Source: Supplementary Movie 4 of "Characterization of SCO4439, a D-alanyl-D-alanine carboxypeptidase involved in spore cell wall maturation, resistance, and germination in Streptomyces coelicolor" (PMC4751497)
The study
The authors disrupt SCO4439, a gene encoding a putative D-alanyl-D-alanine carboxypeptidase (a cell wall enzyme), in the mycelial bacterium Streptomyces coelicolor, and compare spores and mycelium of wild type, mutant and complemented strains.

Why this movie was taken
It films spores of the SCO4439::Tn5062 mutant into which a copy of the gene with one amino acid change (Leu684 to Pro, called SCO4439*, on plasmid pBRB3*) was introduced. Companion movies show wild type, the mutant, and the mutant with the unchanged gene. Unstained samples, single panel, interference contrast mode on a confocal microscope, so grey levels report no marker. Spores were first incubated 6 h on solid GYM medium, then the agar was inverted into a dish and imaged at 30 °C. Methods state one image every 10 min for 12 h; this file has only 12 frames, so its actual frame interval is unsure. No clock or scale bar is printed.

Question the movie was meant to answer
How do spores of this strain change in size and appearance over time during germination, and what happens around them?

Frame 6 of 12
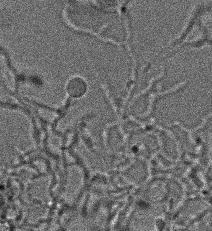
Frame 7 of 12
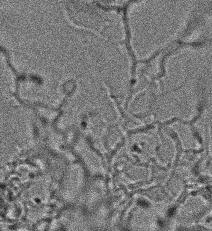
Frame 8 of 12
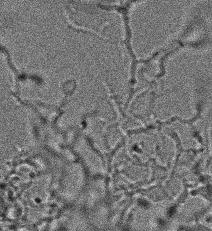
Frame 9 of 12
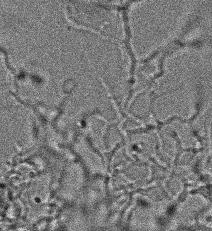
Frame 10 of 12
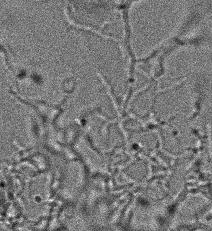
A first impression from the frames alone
Round cell gives way in one interval and leaves a stable, smaller, still rounded ring. Frames: the cell keeps a broad, dark, smooth body through frame 6. In frame 7 it is a thin, pale-centred ring of clearly smaller diameter on the same filament, and the ring neither refills, crumples nor shrinks further through frame 12. Hyphae elsewhere regain in frames 7 and 10 the contrast they had in frames 5 and 6, so focus alone is a poor explanation. Established knowledge: a wall stretched by turgor shrinks elastically when pressure is lost. Inference: the wall carried a large reversible strain, then failed as a cell rather than dissolving. The lasting round outline suggests local rupture with most of the sacculus intact. Alternatively the ring is an inner layer or resealed membrane vesicle, or the cell detached and exposed a hyphal loop. The drop in diameter could serve as a direct readout of wall strain in this strain.

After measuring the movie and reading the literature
Over-swollen spore bursts and shrinks; already reported
In this cell-wall mutant one over-swollen germinated spore suddenly loses its dark contents and shrinks to a pale ring about two thirds as wide, an event the paper itself shows for this same spore and labels 'deswelling + lysis'.

Spores of Streptomyces coelicolor normally swell, put out a germ tube and then slim down. When the carboxypeptidase SCO4439 is lost or weakened, the spore body keeps swelling after the germ tube has grown. The question was what happens to one such spore between frames 6 and 7. What was not tested comes first: there is no dye on this cell, no depth series, and one cell per movie.

The change is real in the one over-swollen spore followed. For six frames it is a round dark body growing from 18.2 to 19.5 pixels while its centre pales. In frame 7 the dark interior is gone and a thin ring remains on the same stalk, its wall line reduced from 16.6 to 10.9 pixels, about two thirds. It stays at 11.3 to 13.5 pixels through frame 12 and never refills. The ring scores above blank background, and no full-size cell appears elsewhere in the plane afterwards.

Some measurements soften this. The outer edge falls less, to 0.82. The ring fades, looks oval and sits seven pixels to one side. Focus shifts at this very interval, although nearby hyphae keep their detail.

A similar event occurs in one spore of the parent mutant's movie, where direct profiles give a drop from 25 to 19 pixels and one automatic edge fit, confused by crossing hyphae, showed none. It is not seen in the wild-type or complemented movies, but those end too early to serve as controls.

The best explanation is lysis: the spore loses its membrane barrier and pressure and its envelope shrinks. That is the authors' own account. Figure 1q displays this very spore, 3.9 micrometres at 15 h and 2.5 at 15.1 h, labelled 'deswelling + lysis'. Figure 1n shows the parent mutant falling from 4.5 to 2.7 micrometres, and Figure 1p shows a deswollen parent-mutant spore admitting propidium iodide. The text says spores reach greater dimensions 'before lysing due to osmotic shock', and Figure 7 draws the stage. Supplementary images of this strain at 8 and 15 h are static and show no collapse sequence.

What the parts read do not add is the persistence of the ring, seen here in one cell, or a reading of the size drop as elastic wall strain. That reading is untested: a deflated envelope need not sit at its relaxed size, and unstained images cannot tell wall from membrane. Related ghosts and turgor-stretched walls are known in other bacteria (abstracts). The finding is genuine, largely correctly seen, and already published.

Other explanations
1. Focus change only (about 4%). For: focus shifts between frames 6 and 7. Against: hyphal detail is kept and the body never returns in six frames; Movie 2 repeats; PI entry in the parent mutant.
2. Cell detached or moved, exposing a hyphal loop (about 4%). For: ring centre jumps about 7 px. Against: ring on the same stalk; template search finds no full-size cell in plane in frames 7-12; Movie 2 repeats. Departure out of plane is not excluded.
3. Deswelling without death, as in wild-type spores (about 4%). For: no viability dye on this cell. Against: paling core, fading ring and stalk; PI entry in the parent mutant.
4. Nature of the ring, given lysis: relaxed or deflated wall (favoured), inner layer or resealed membrane vesicle. Unstained images cannot separate these.

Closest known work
Nearest: PMC4751497 (opened, source paper). Same cell, same event, same explanation (deswelling plus lysis, osmotic). Left over: only that the ring lasts six frames in 1 cell, and the untested strain reading.
- PMC5693915 (opened at passages, Streptomyces germination review): normal darkening, swelling, germ tube stages; the passages returned do not discuss this collapse.
- PMC8372035 (opened at passages, beta-lactam lysis in E. coli): bulging and lysis with an elastic wall model; different organism and trigger.
- PMC3869158 and PMC10865782 (abstracts only): E. coli bursting under osmotic stress; shape-retaining ghost after phage lysis.
- PMC4458890 and PMC8418109 (abstracts only): streptococcal wall stretching with turgor; E. coli cell length before and after hyperosmotic shock as a stiffness measure, the idea behind the proposed readout.

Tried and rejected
- Focus as the whole cause: hyphal detail metrics argue against; not fully excluded without z-stacks.
- Noise ring: same fit on blank regions, rejected.
- Displaced intact cell in plane: template search that recovers the real cell in frames 1-6, rejected in plane only.
- Outer-edge fit after collapse (0.82): unstable, so the wall line is the main ratio; both are reported.
- Wall-line fit in frames 1-4: not used, body filled.
- Movie 2 automatic fit: wall line 25.9 to 20.8 px (0.80); edge fit gave 24.0 px in both frames 6 and 7, i.e. no drop, and failed visibly amid crossing hyphae. Direct line profiles gave 25 to 19 px.
- Movies 1 and 3 as negative controls: stage too early, not used as such.

